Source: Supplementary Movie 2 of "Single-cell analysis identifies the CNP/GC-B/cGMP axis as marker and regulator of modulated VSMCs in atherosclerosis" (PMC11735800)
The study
The authors image the messenger cGMP in single vascular smooth muscle cells, in culture and in isolated healthy or atherosclerotic mouse arteries, to compare responses to the peptides ANP and CNP and to nitric oxide (NO).

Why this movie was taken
It examines a plaque in an opened artery, kept alive outside the body, from an ApoE-deficient mouse on an atherogenic diet. The FRET sensor cGi500 is expressed globally, so not only in smooth muscle cells. Spinning-disk imaging is from the luminal side and reaches only outer plaque layers. The opening yellow view is sensor YFP fluorescence (scale bar 50 µm), probably a 3D view of the plaque. Later, a colour-coded map is at left (presumably the cGMP signal; the colour bar is unlabelled) and traces from one example cell at right: cyan CFP (F480), yellow YFP (F535), black CFP/YFP ratio, which follows cGMP. A true signal moves CFP and YFP in opposite directions. Red bars mark CNP (250 nM), ANP (250 nM) and the NO donor DEA/NO (1 µM); asterisks mark refocusing. Recorded at 0.2 Hz (every 5 s); trace scale bars 3 min and 10%.

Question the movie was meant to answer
Does cGMP change in individual plaque cells when each drug is applied, and in which cells?

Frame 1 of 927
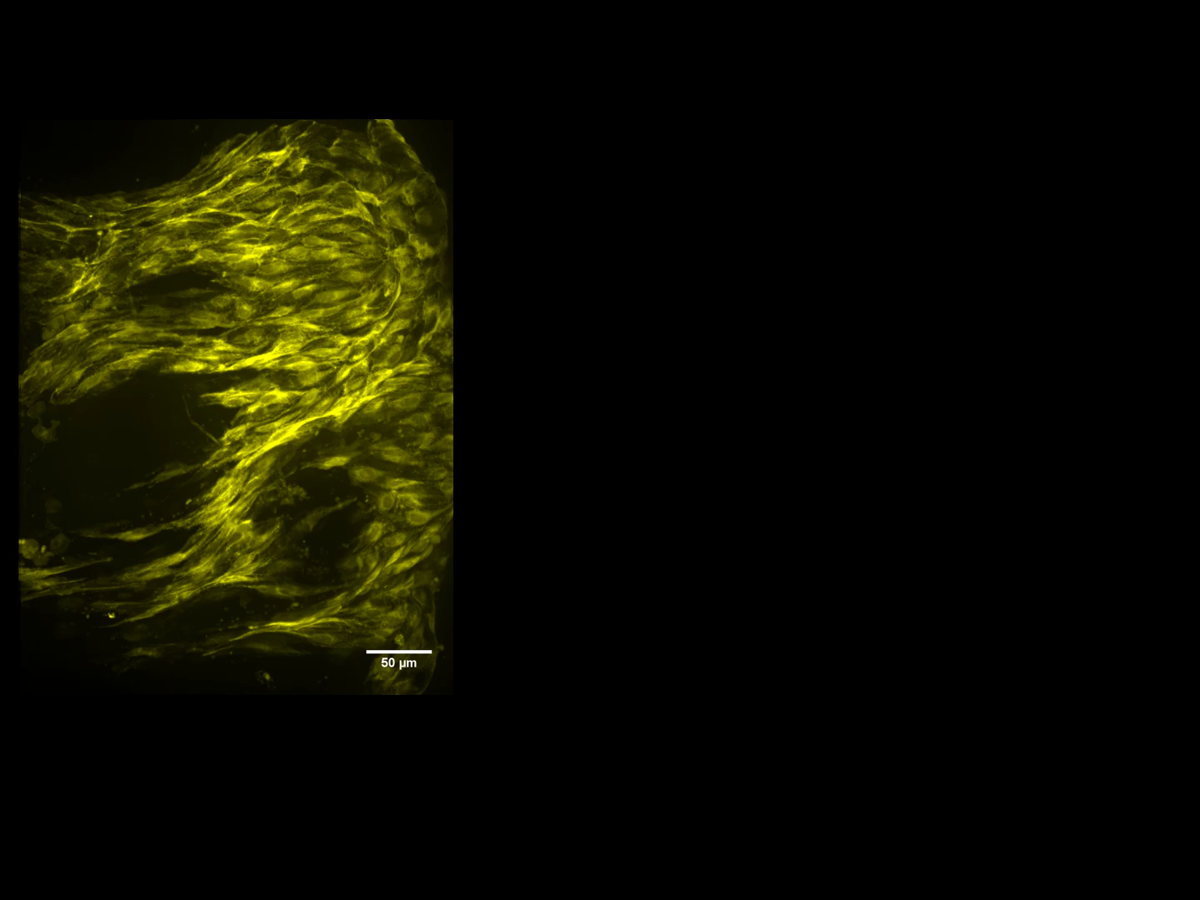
This is the outer, lumen-facing part of an atherosclerotic plaque, where smooth muscle cells that have left the contractile state typically mix with endothelial and immune cells in lipid-rich matrix. In vascular cells generally, three routes make cGMP: CNP activates the membrane guanylyl cyclase GC-B, ANP activates GC-A, and NO activates the soluble cyclase in the cytosol. Phosphodiesterases break cGMP down, so its level reflects synthesis against removal. Applying each drug in turn asks which cyclases are working in each plaque cell. When cGMP binds cGi500, FRET falls, so CFP rises, YFP drops and CFP/YFP increases.

No drug response is being shown yet. YFP alone reports where the sensor is and how much each cell holds, not its cGMP. Most labelled cells are elongated spindles, packed side by side in curving bundles, with plumper oval cells among them and a few dim, rounded ones at the margins of the gaps. The spindles are probably smooth muscle-derived, perhaps part of a fibrous cap, but global expression means shape alone cannot prove identity. The dark gaps could be cell-poor matrix or lipid, poorly expressing cells, or tissue beyond imaging depth. The cells' intact outlines suggest preserved tissue, though not yet that they can signal.

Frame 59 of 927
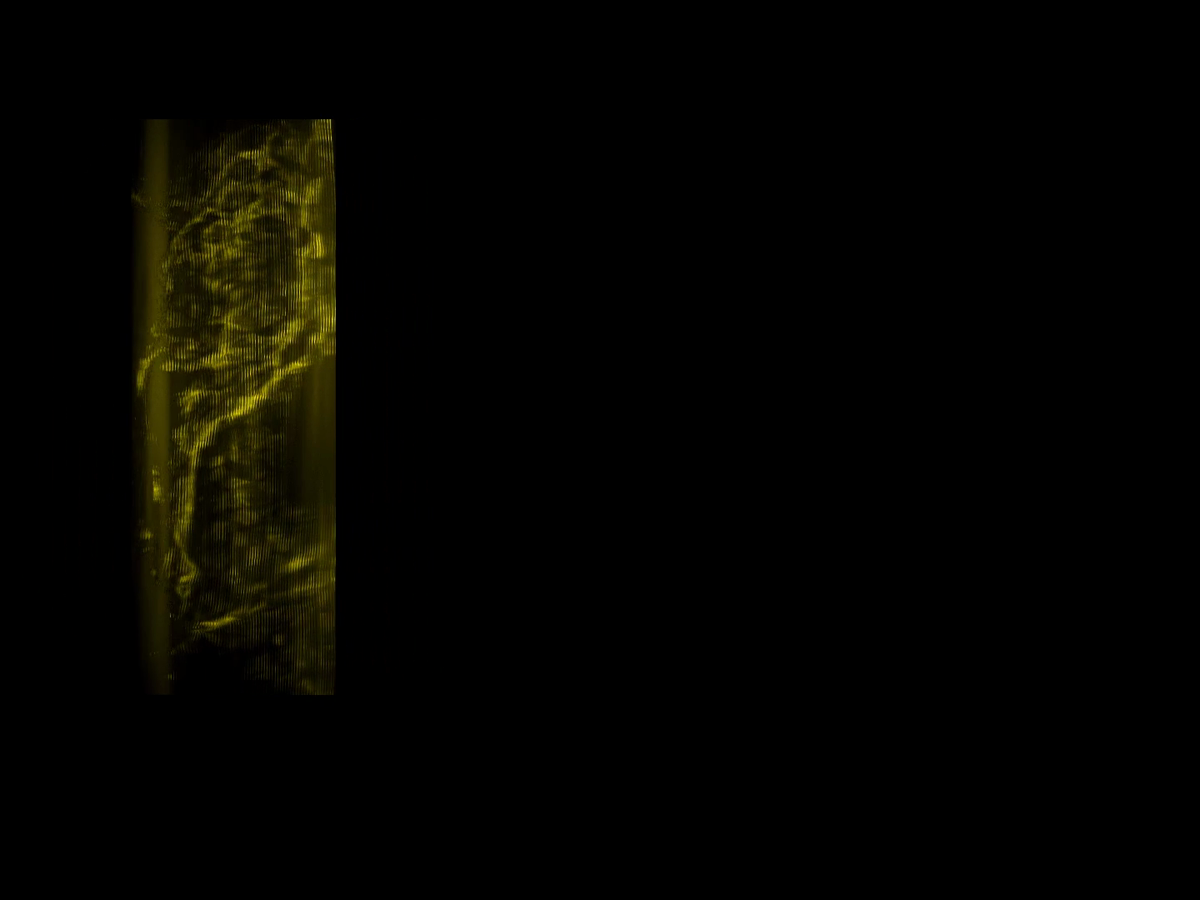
The cells themselves do not visibly change here: the same plaque is being turned towards its side, so the apparent narrowing of the tissue is not contraction, and the dimmer YFP is most likely a change of rendering rather than a cGMP response.

The turn shows that the sensor-expressing cells form a folded, uneven layer rather than a flat sheet. The dense spindle bundle becomes a continuous, sharply bent ridge, and the plumper oval cells beside it shift relative to it, so they lie at a different depth. Part of the dark space next to the bundle therefore reflects relief or depth, not simply an absence of cells. A granular cluster near the bundle also becomes clearer; it could be lipid-laden cells or cell remnants, but YFP cannot decide.

This matters for the drug test, because cells at different depths may meet each drug at different times, and one focal plane will sample only some of them.

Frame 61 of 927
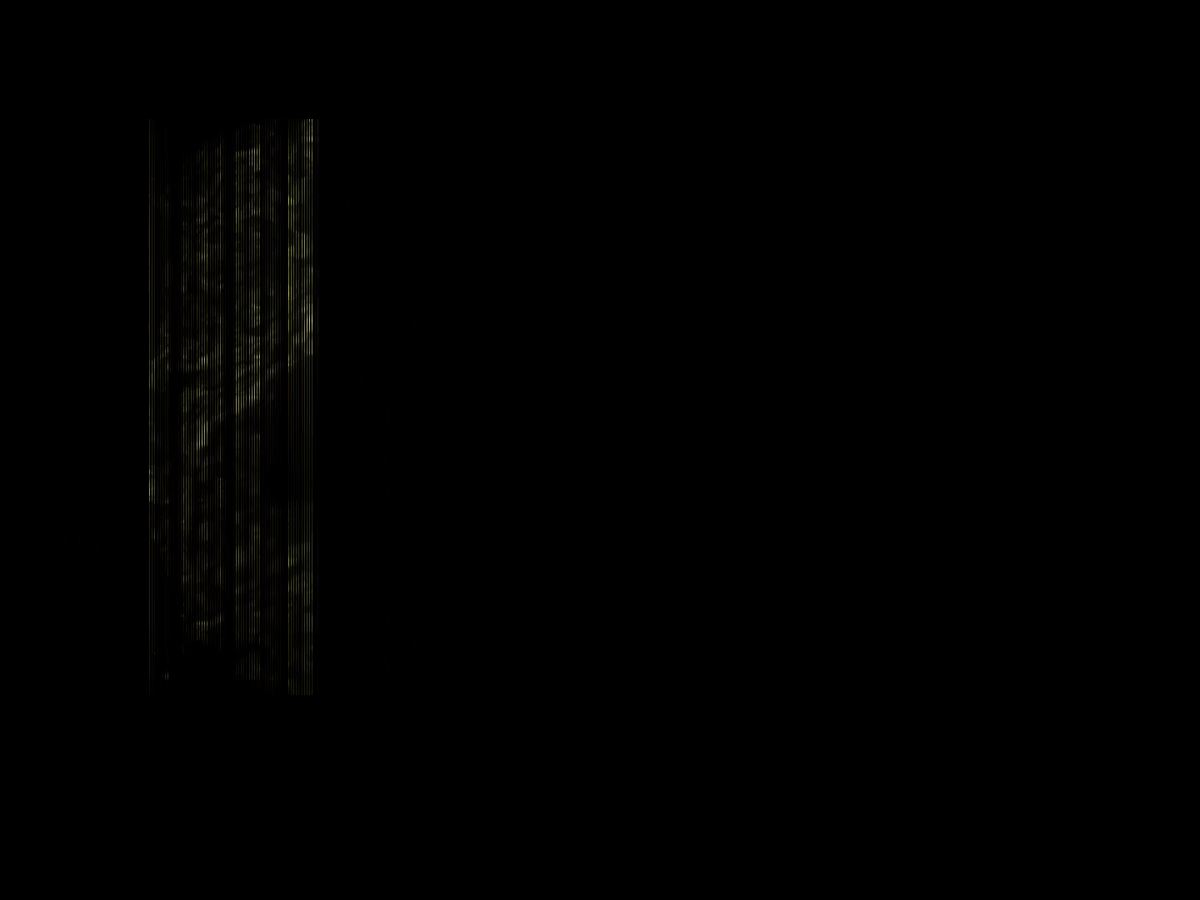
The plaque cells show no visible biological change here. The turn has nearly reached edge-on, and the YFP has collapsed in every cell at once, within a frame or two and almost to darkness. cGMP binding would not do this: it shifts FRET and lowers YFP only modestly, would build up over seconds to minutes, and would probably differ between cells with different cyclases. Bleaching or sensor loss is equally unlikely, so this is the rendered stack breaking into separate strips as it is viewed from the side.

The spindle bundle can still be followed as an interrupted oblique band, with patchy sensor signal on both sides, so the same tissue remains in view. Individual cell borders are lost, however, and the dark stripes between strips should not be read as cell-free matrix or lipid. This view adds nothing reliable about plaque thickness or cell identity, and it does not yet test any cyclase.

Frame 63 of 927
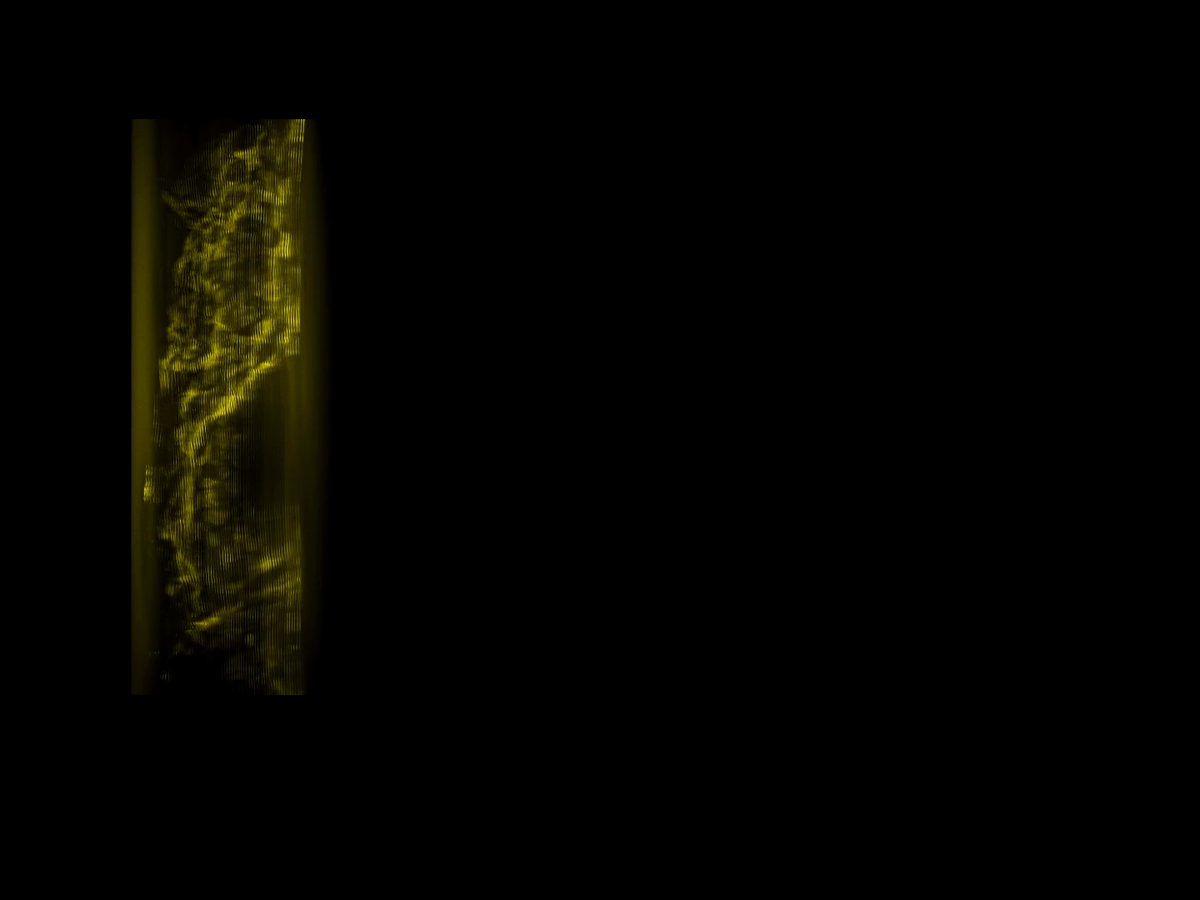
The plaque cells have not changed biologically: YFP returns throughout the tissue within two movie frames, which confirms that the preceding blackout was a rendering effect and not cGMP binding, bleaching or sensor loss. The dark stripes have largely closed, so they were not cell-free matrix.

Seen nearly from the side, the sensor-expressing cells again form a continuous but strongly folded layer. The spindle bundle runs through it as a bright oblique ridge, bordered on one side by a darker hollow, and curved bands of cells elsewhere surround dimmer pockets. This fits a plaque whose outer cells follow an uneven surface, probably over matrix or lipid, although poor expression or light lost in deeper tissue could also darken these pockets. The smooth glow along both edges is probably blur at the ends of the stack, so it should not be read as a cell layer or used to judge cap thickness.

No cyclase has been tested yet.

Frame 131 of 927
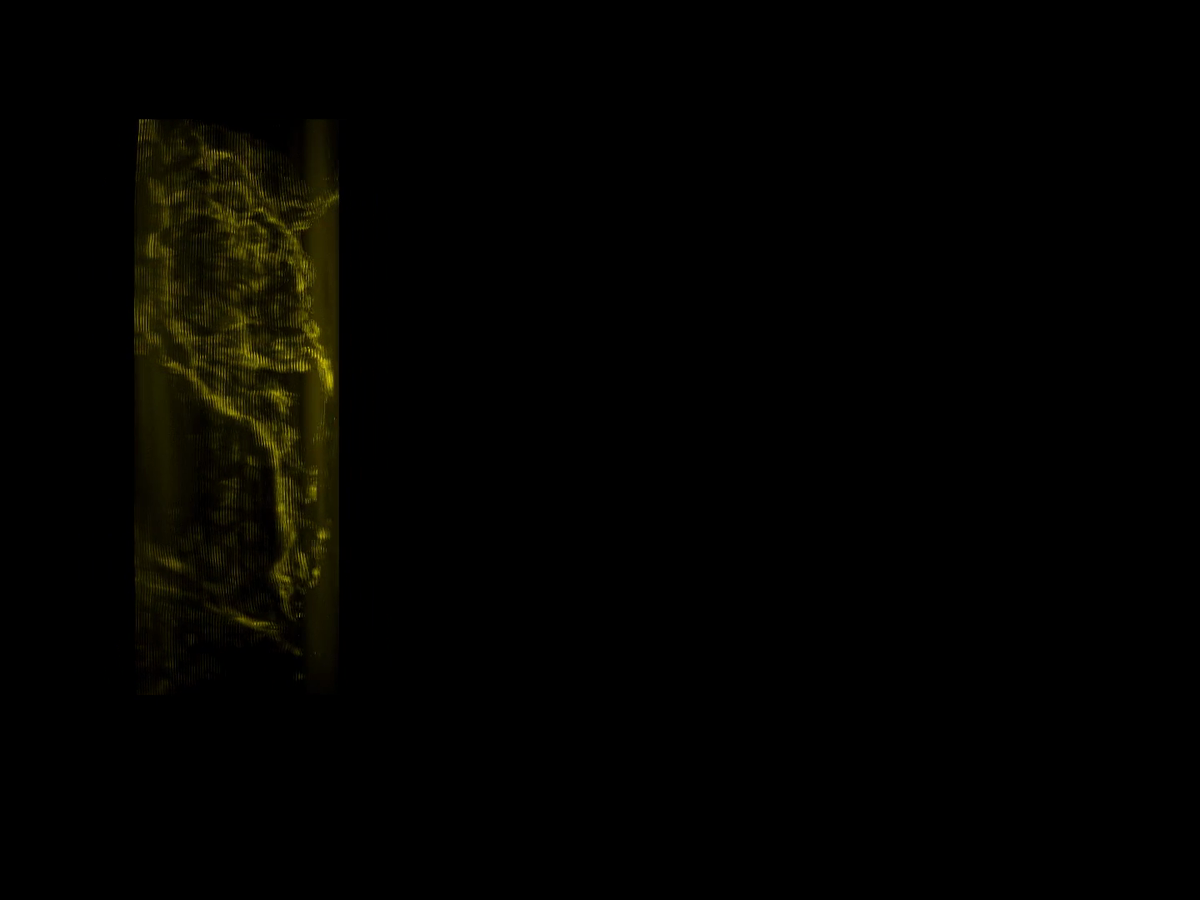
The plaque cells still show no visible biological response. The tissue has swung past a view from behind, where the same spindles, gaps and cluster appear as a mirror image, and on towards its other edge, so the dimming and narrowing again come from the turn.

The swing does clarify the architecture. Where the spindles are densest, the sensor-expressing cells form a compact band. Beside the cell-poor area, this splits into the spindle bundle and a sparser layer carrying oval cells and the granular cluster. The cluster slides from beside the bundle to overlap it as the view changes, confirming that it lies at a different depth. This corrects my earlier reading of one continuous folded layer: at least part of the plaque has two cell levels, separated by a space with little sensor signal, probably matrix or lipid.

Such layering could give neighbouring cells different access to the drugs, as well as different identities. YFP cannot show which level faces the lumen, and no cyclase has been tested yet.

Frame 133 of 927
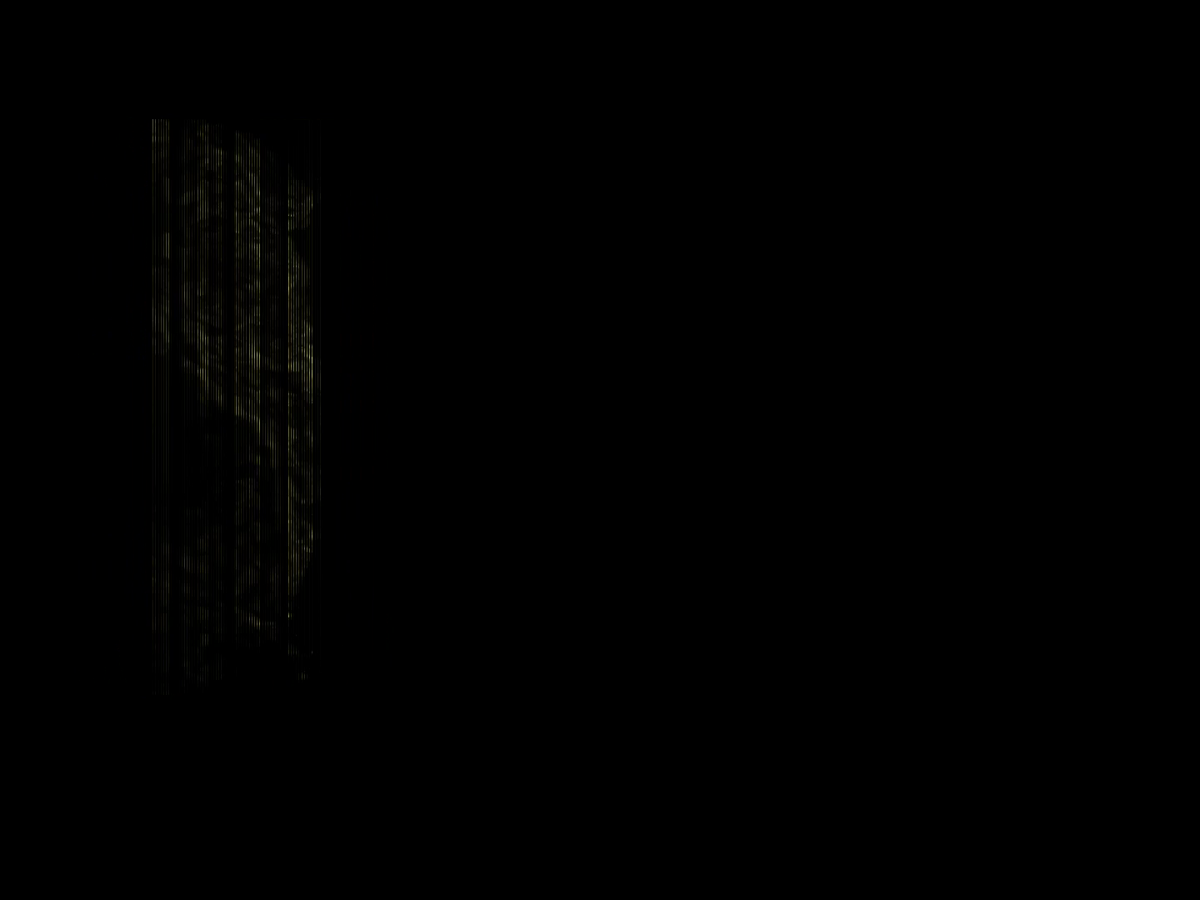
The plaque cells show no visible biological change. As the turn reaches edge-on from the opposite side, YFP collapses across the whole tissue within a frame or two, just as it did at the first edge-on view. Its recurrence at this viewing angle, in every cell regardless of shape or depth, again points to the rendered stack breaking into strips rather than to cGMP, which would lower YFP only modestly, or to cells losing sensor.

Patchy sensor signal remains in the compact cell-rich region, and its oblique border with the cell-poor area can still be followed across the strips, so the same tissue is in view. Single spindles and oval cells cannot be separated, however, so this view neither strengthens nor weakens the case for two cell levels, and the gaps between strips say nothing about matrix or lipid. No cyclase has been tested yet.

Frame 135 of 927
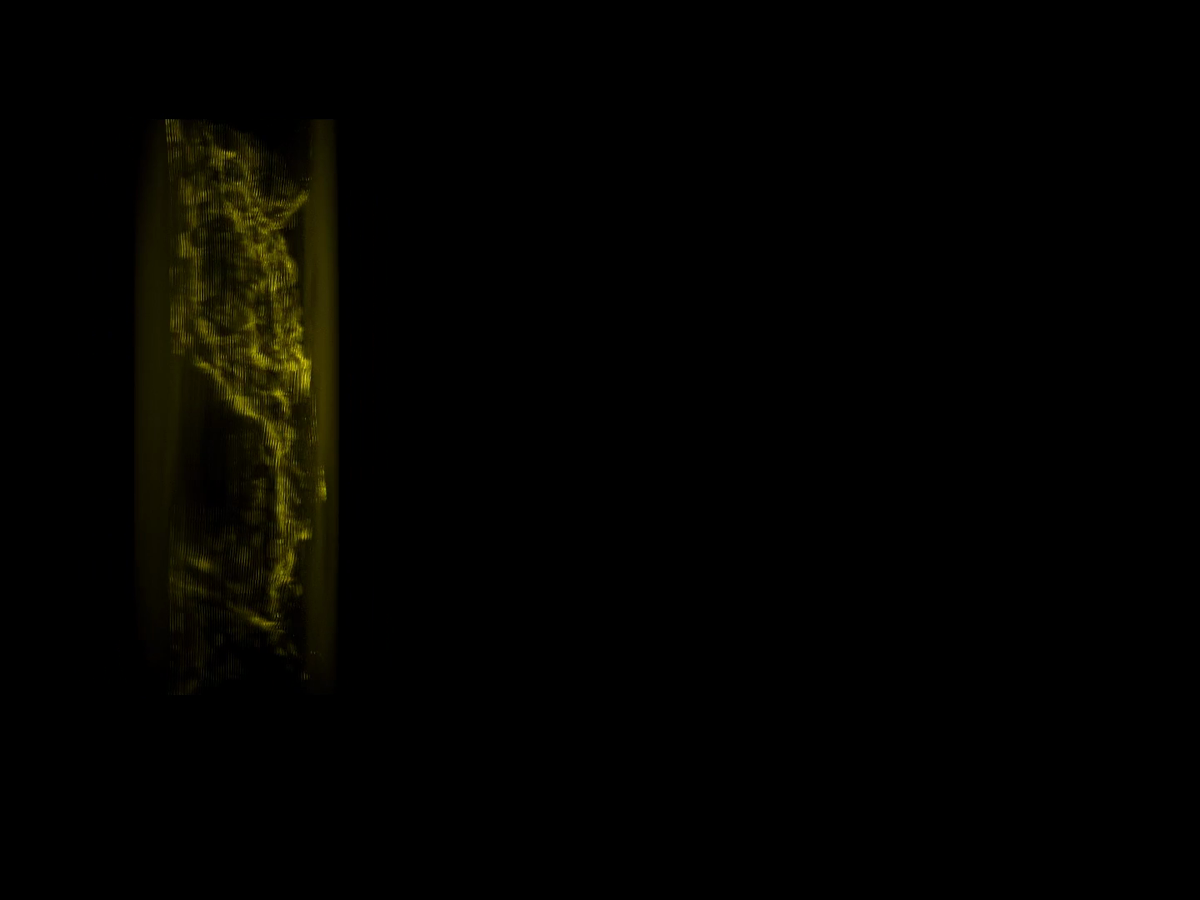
The plaque cells show no biological change: YFP returns across the whole tissue within two movie frames, so this second blackout was also a rendering effect, not cGMP binding or sensor loss.

The near-side view does show how unevenly the cells are arranged. In the cell-rich part, sensor signal spans much of the depth between the blurred edges as a mesh around dark pockets, which could be matrix, lipid or poorly expressing cells. Beyond a sharp oblique border, this mass tapers to a single thin strand, probably the spindle bundle seen end-on or along its side, bordering a large hollow with little signal. A small bright patch lies apart from the strand, which modestly supports two cell levels there, although cells from different lateral positions overlap at this angle, so neither cap thickness nor cell number can be read from it.

No cyclase has been tested yet.

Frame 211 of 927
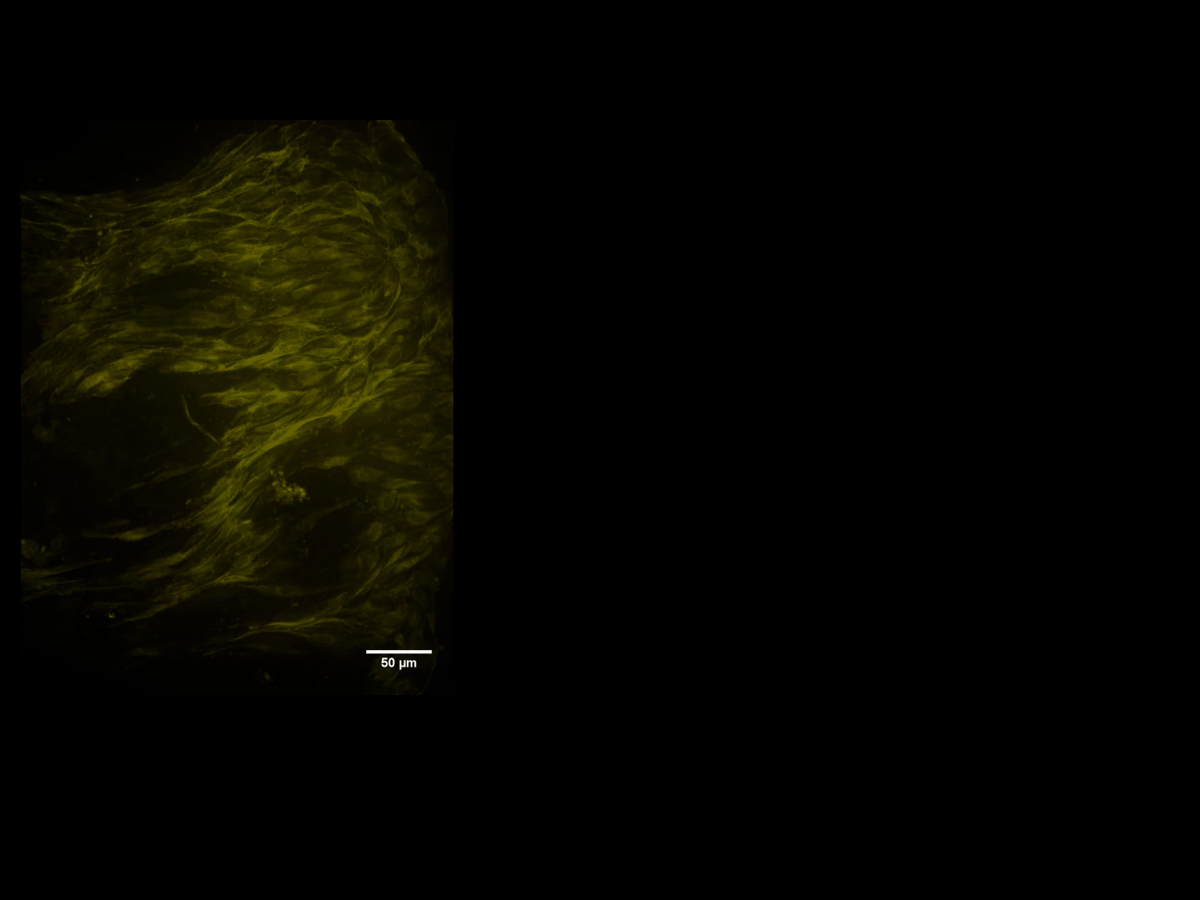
The plaque cells still show no visible cGMP response. The tissue has completed a full turn back to its first face-on view, and its YFP rises and then falls, but the cells do not dim together: the spindles lose most of their signal while the granular cluster beside the bundle and a thin process in the gap stand out more. This depth-dependent shift fits a change in how the stack is displayed, not cGMP binding.

The rest of the turn strengthens the two-level picture. Seen obliquely, the spindle bundle narrows to the strand seen from the side, while the cluster and a strip of oval cells separate from it across a gap. Face-on, the cell-rich part resolves into individual spindles tens of micrometres long, packed along shared curves. Smooth muscle-derived cap cells probably align this way, following matrix or mechanical stress, but alignment cannot prove identity. The lone process could be a cell extension or a fibre.

No cyclase has been tested yet.

